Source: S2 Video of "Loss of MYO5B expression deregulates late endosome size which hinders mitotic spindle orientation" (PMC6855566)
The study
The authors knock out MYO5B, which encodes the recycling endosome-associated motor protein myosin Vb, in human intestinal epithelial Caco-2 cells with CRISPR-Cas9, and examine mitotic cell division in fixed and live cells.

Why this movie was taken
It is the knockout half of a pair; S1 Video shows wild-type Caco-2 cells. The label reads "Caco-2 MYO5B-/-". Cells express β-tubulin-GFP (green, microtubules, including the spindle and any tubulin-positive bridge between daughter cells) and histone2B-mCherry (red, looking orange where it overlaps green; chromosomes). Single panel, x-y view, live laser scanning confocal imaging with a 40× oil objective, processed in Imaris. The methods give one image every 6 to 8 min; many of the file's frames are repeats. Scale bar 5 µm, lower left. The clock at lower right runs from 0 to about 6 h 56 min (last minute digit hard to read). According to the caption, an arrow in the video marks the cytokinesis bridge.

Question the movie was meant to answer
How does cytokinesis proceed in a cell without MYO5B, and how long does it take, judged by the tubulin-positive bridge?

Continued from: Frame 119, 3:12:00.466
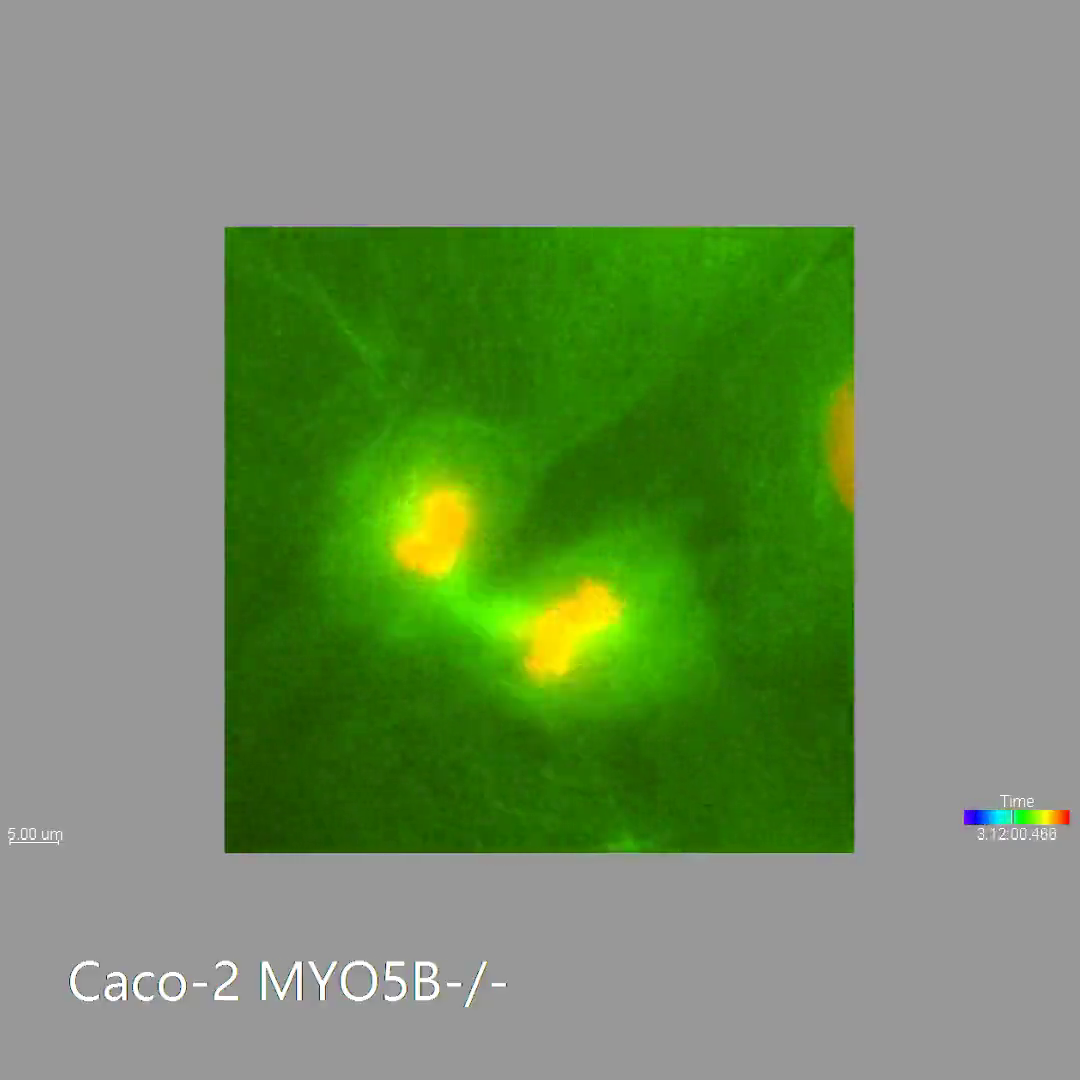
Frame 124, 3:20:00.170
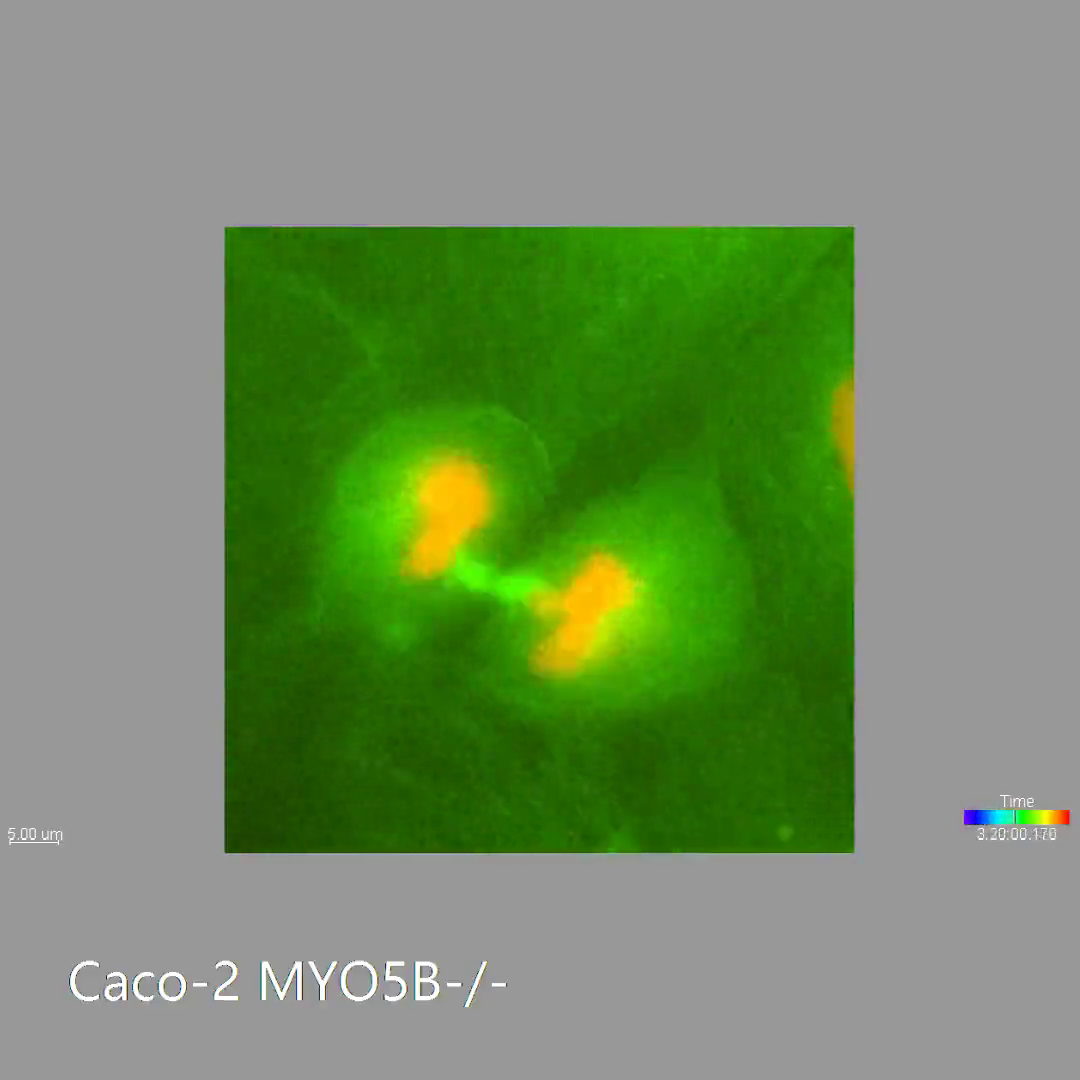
The furrow has essentially finished ingressing, and the daughters, lacking myosin Vb, now share a compact intercellular bridge. The loose midzone bundle has become a bright tubulin-GFP rod about 2 µm wide and 8 µm long, probably through further ring constriction and microtubule bundling by PRC1 and centralspindlin. A tubulin-poor cleft now lies on the lower side too, so the furrow's early one-sidedness did not stop it closing from both sides.

The rod's two bright segments meet at a slightly dimmer kink, perhaps a forming midbody, where dense protein packing or a bend out of focus could weaken the signal.

The H2B-mCherry masses are about 18 µm apart and look larger and smoother, with less overlapping tubulin, suggesting early decondensation and spindle loss. A small chromatin lobe on the right mass points toward the bridge; no thread crosses it, so this is not evidence of trapped DNA. The right daughter's cytoplasm also reaches farther out, consistent with early respreading. A small tubulin-bright spot is again distinct beside the left daughter; it is probably the midbody-like body seen before mitosis, which had neared the cell and blurred by 2:56. Bridge stability and abscission remain untested.

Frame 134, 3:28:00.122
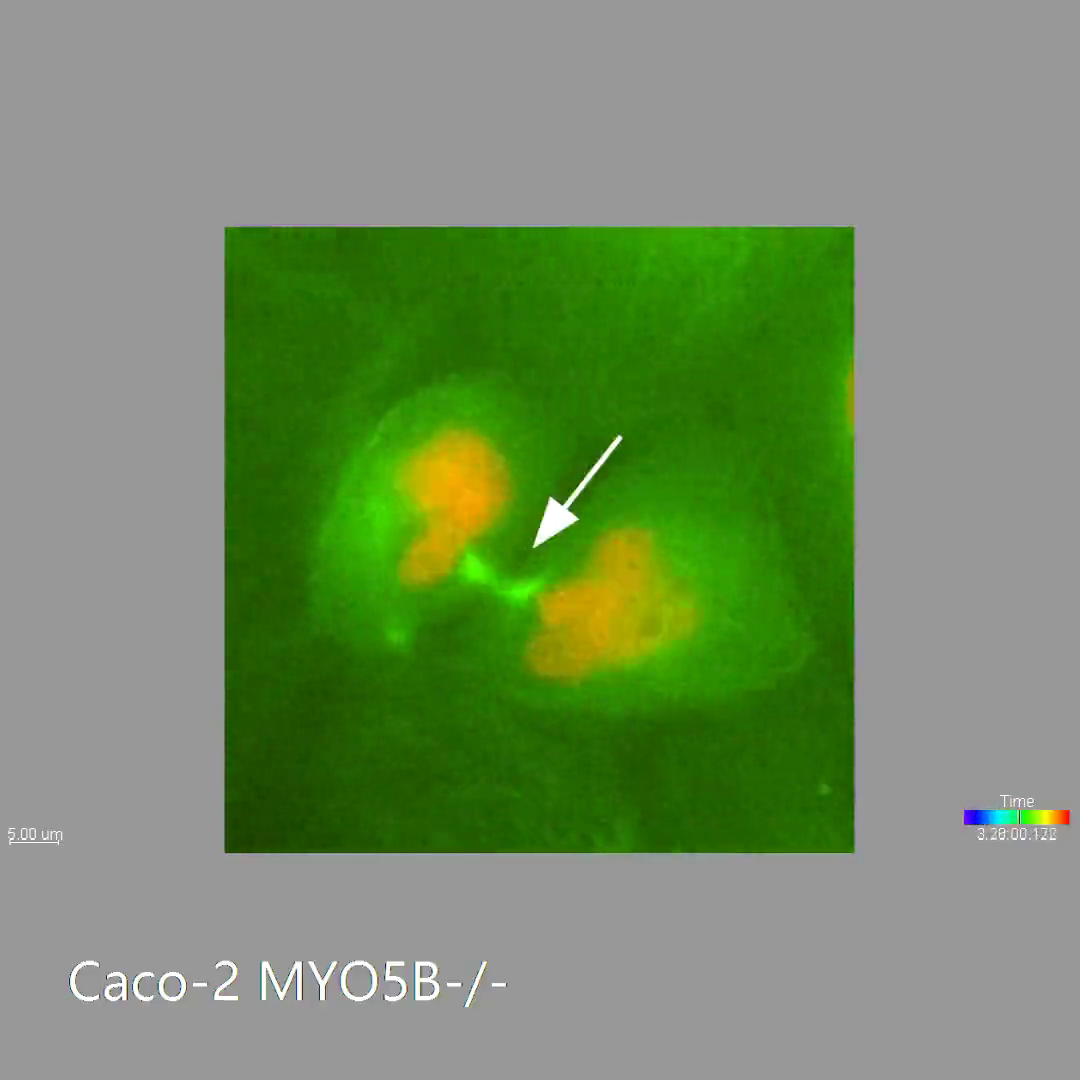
The daughters have begun rebuilding interphase nuclei while still joined by an intact bridge, so exit from mitosis is running ahead of abscission, as it normally does. The H2B-mCherry masses have swollen and dimmed since 3:20: the right one's outline has grown by about half and the left one's by about a third, probably through decondensation and nuclear import across a re-forming envelope. The right mass's small lobe toward the bridge has merged into this expanding chromatin and no thread crosses, further evidence against trapped DNA.

The bridge, marked by the arrow, has thinned to about 1 to 1.5 µm. Its two tubulin-GFP arms meet at a narrower, dimmer kink, which strengthens the midbody reading, though a bend out of focus remains possible. The arms still appear connected, so nothing indicates severing.

The daughters' outer edges have moved farther apart on both sides and their nuclei now lie about 20 µm apart, which is respreading rather than drift alone. Although the clock's minute digit still looks like 3:28, the movie's regular 8-minute steps put this image at about 3:36. Without myosin Vb, the bridge has matured and lasted about 24 minutes since 3:12, too early to show altered abscission.

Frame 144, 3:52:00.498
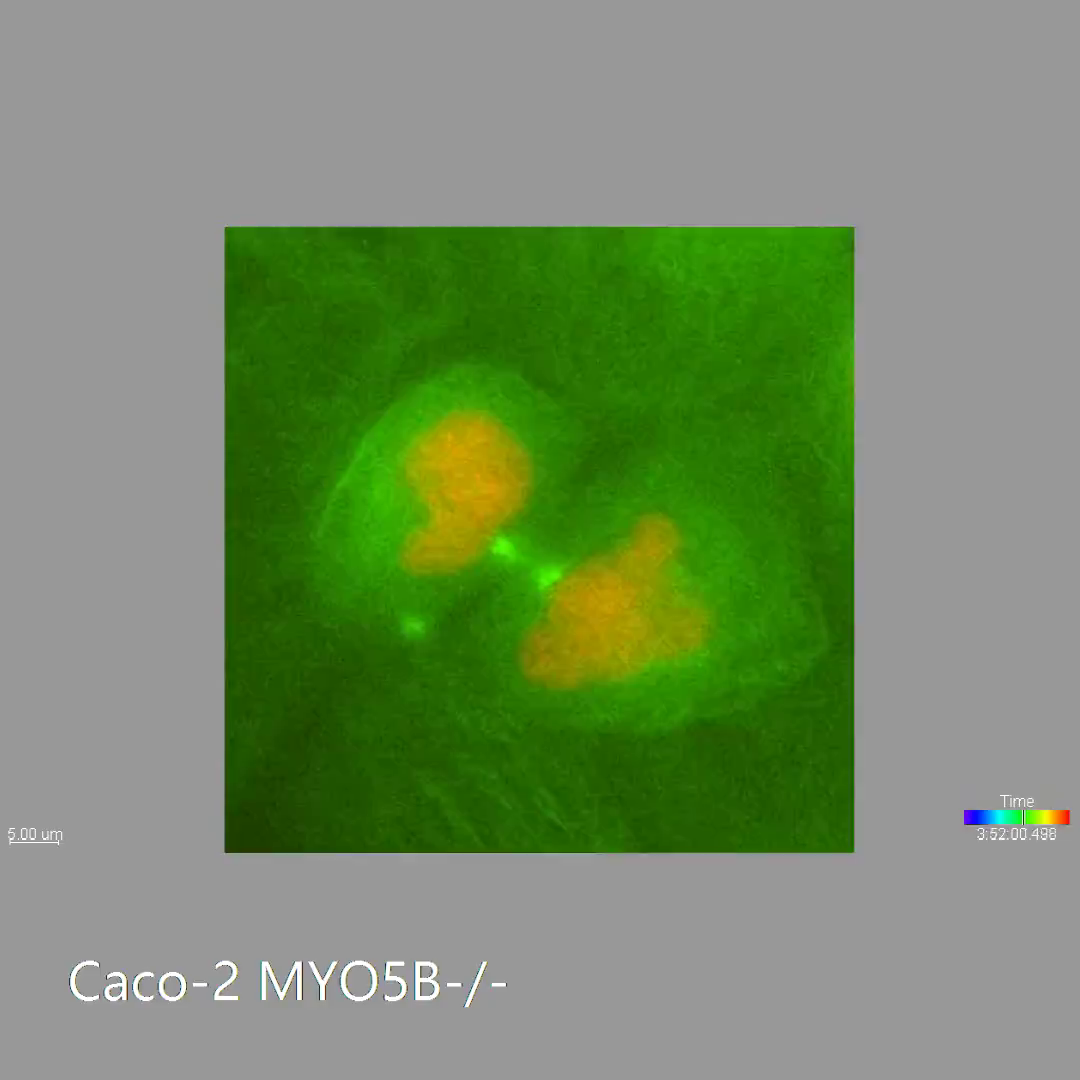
The daughters are still joined, and their bridge has lasted about 40 minutes since 3:12 without myosin Vb. Between about 3:36 and 3:44 it straightened, and by 3:52 its tubulin-GFP appears as two compact foci about 6 µm apart, joined by a faint line. The flanks may have shortened, or may now run partly along the viewing direction. Tension from the daughters may have pulled the bridge straight. Because the dim centre outlasts the kink, a bend out of focus is now less likely. A midbody packed with PRC1 and centralspindlin, between two microtubule-rich flanks, fits better, although the gap is wide and the middle may also be losing microtubules.

In other cells, spastin usually clears microtubules from a flank beside the midbody before ESCRT-III cuts. Both flanks remain bright here, so abscission is not evident. The daughter nuclei are smoother and the left one broader, about 12 µm, as expected during decondensation. Both stay lobed, the left one keeping a lower lobe toward the bridge. Forty minutes is not yet a clear delay: the bridge in the wild-type companion movie also kept continuous tubulin for about 50 minutes.

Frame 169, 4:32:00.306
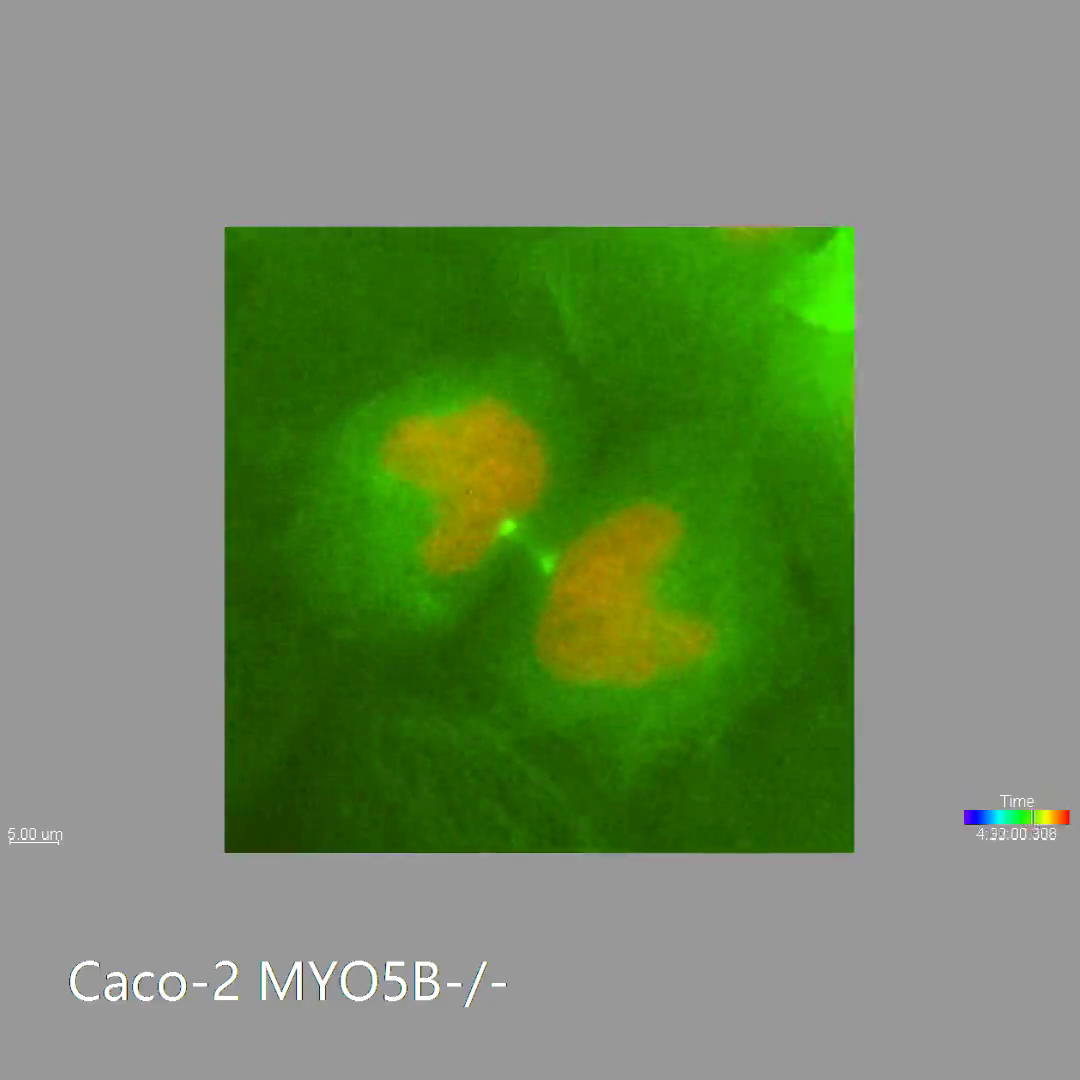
The daughters remain joined by a stalled-looking but stable bridge, now about 80 minutes old without myosin Vb. Its two tubulin-GFP foci have become smaller and tighter, yet stay 5 to 6 µm apart with a faint link still detectable. This fits two bundled microtubule flanks beside a midbody. Neither flank has disappeared, so there is no sign of the microtubule clearance that usually precedes the ESCRT-III cut. In the wild-type companion movie the bridge lost continuity after about 50 minutes and its last one-sided trace after about 70, so this bridge has already outlasted that one. One cell of each kind cannot show that myosin Vb is the reason; in HeLa cells the microtubule cut comes about 90 minutes after furrowing on average (PMC10908825).

Both nuclei have become kidney-shaped, their hollows facing away from the bridge, toward the former spindle poles, and the left nucleus's notch has deepened. Diffuse tubulin fills the hollows, so centrosomal microtubules probably shape the re-forming nuclei, although no centrosome is resolved. The wild-type daughters also re-form lobed nuclei, so lobing itself is not a sign of the knockout. The daughters' rounded borders have faded, consistent with flattening, though focus may contribute.

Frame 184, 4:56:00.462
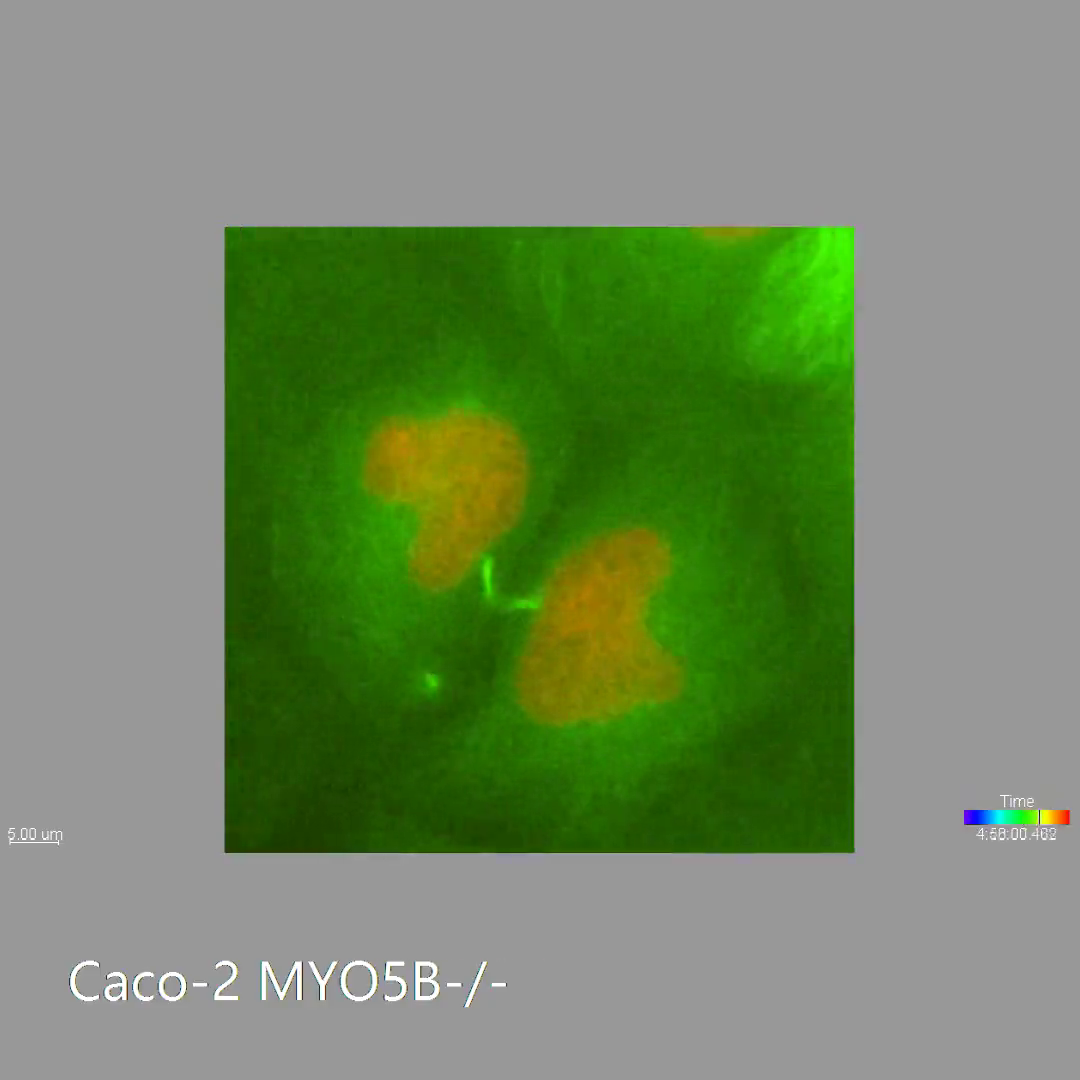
The daughters are still joined without myosin Vb, 104 minutes after the bridge first formed, but the bridge has changed shape. At 4:48 its two foci still stood about 6 µm apart, the left one beginning to lengthen. By 4:56 they appear as two thin tubulin-GFP arms, each about 4 µm long, meeting at a sharp bend with a narrow dim gap. This fits microtubule flanks on either side of a midbody, whose dense packing often blocks tubulin signal.

Both arms persist, so the clearance that usually precedes abscission is not evident. The nuclei have not come closer, so the bend probably reflects lost tension or sideways pushing. The return of long arms within 8 minutes suggests the foci were arms tilted out of this plane rather than truly shortened flanks.

The tubulin spot near the left daughter sharpened and moved 4 to 5 µm away from its nucleus between 4:40 and 4:48. It is probably the midbody-like body already present before mitosis, because it lies on that body's path. A body that existed apart from both spindle poles is unlikely to be this daughter's centrosome.

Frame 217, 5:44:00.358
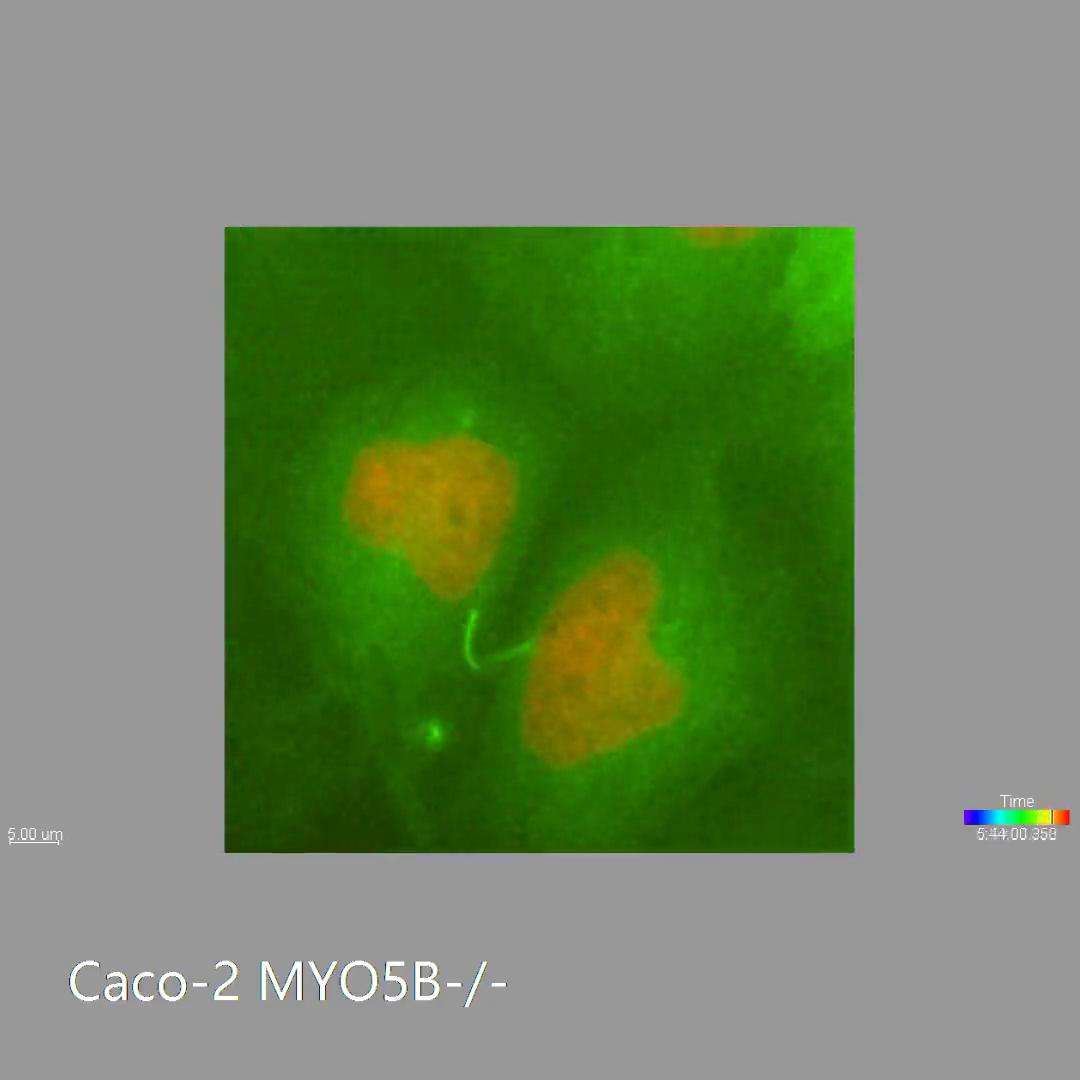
The daughters remain joined without myosin Vb, 152 minutes after the bridge formed. Neither tubulin-GFP flank has been cleared, so nothing suggests that spastin and ESCRT-III have completed abscission. The bridge has become longer and finer: each arm now measures about 5 to 6 µm, against 4 or less before, as the nuclei moved from about 21 to 24 µm apart. Microtubule bundles may have been extended and thinned by this movement, although more bridge may also have tilted into this plane. Its persistent hook argues against tight, straight tension. By about 5:28 the bend had become one smooth curve, and by 5:44 it was angular again with a faint gap. The midbody's dark zone is therefore probably narrow and sensitive to focus.

The left nucleus has filled much of its notch, while dark, probably nucleolar, regions now stand out in both nuclei, consistent with advancing G1. The bright tubulin spot has moved farther from the left nucleus, to about 23 µm, and a fainter focus beside that nucleus's upper rim is the better centrosome candidate. This fits the spot as an old midbody remnant. The bridge has kept both flanks about three times as long as the wild-type companion's bridge stayed continuous, though that is one cell against one.

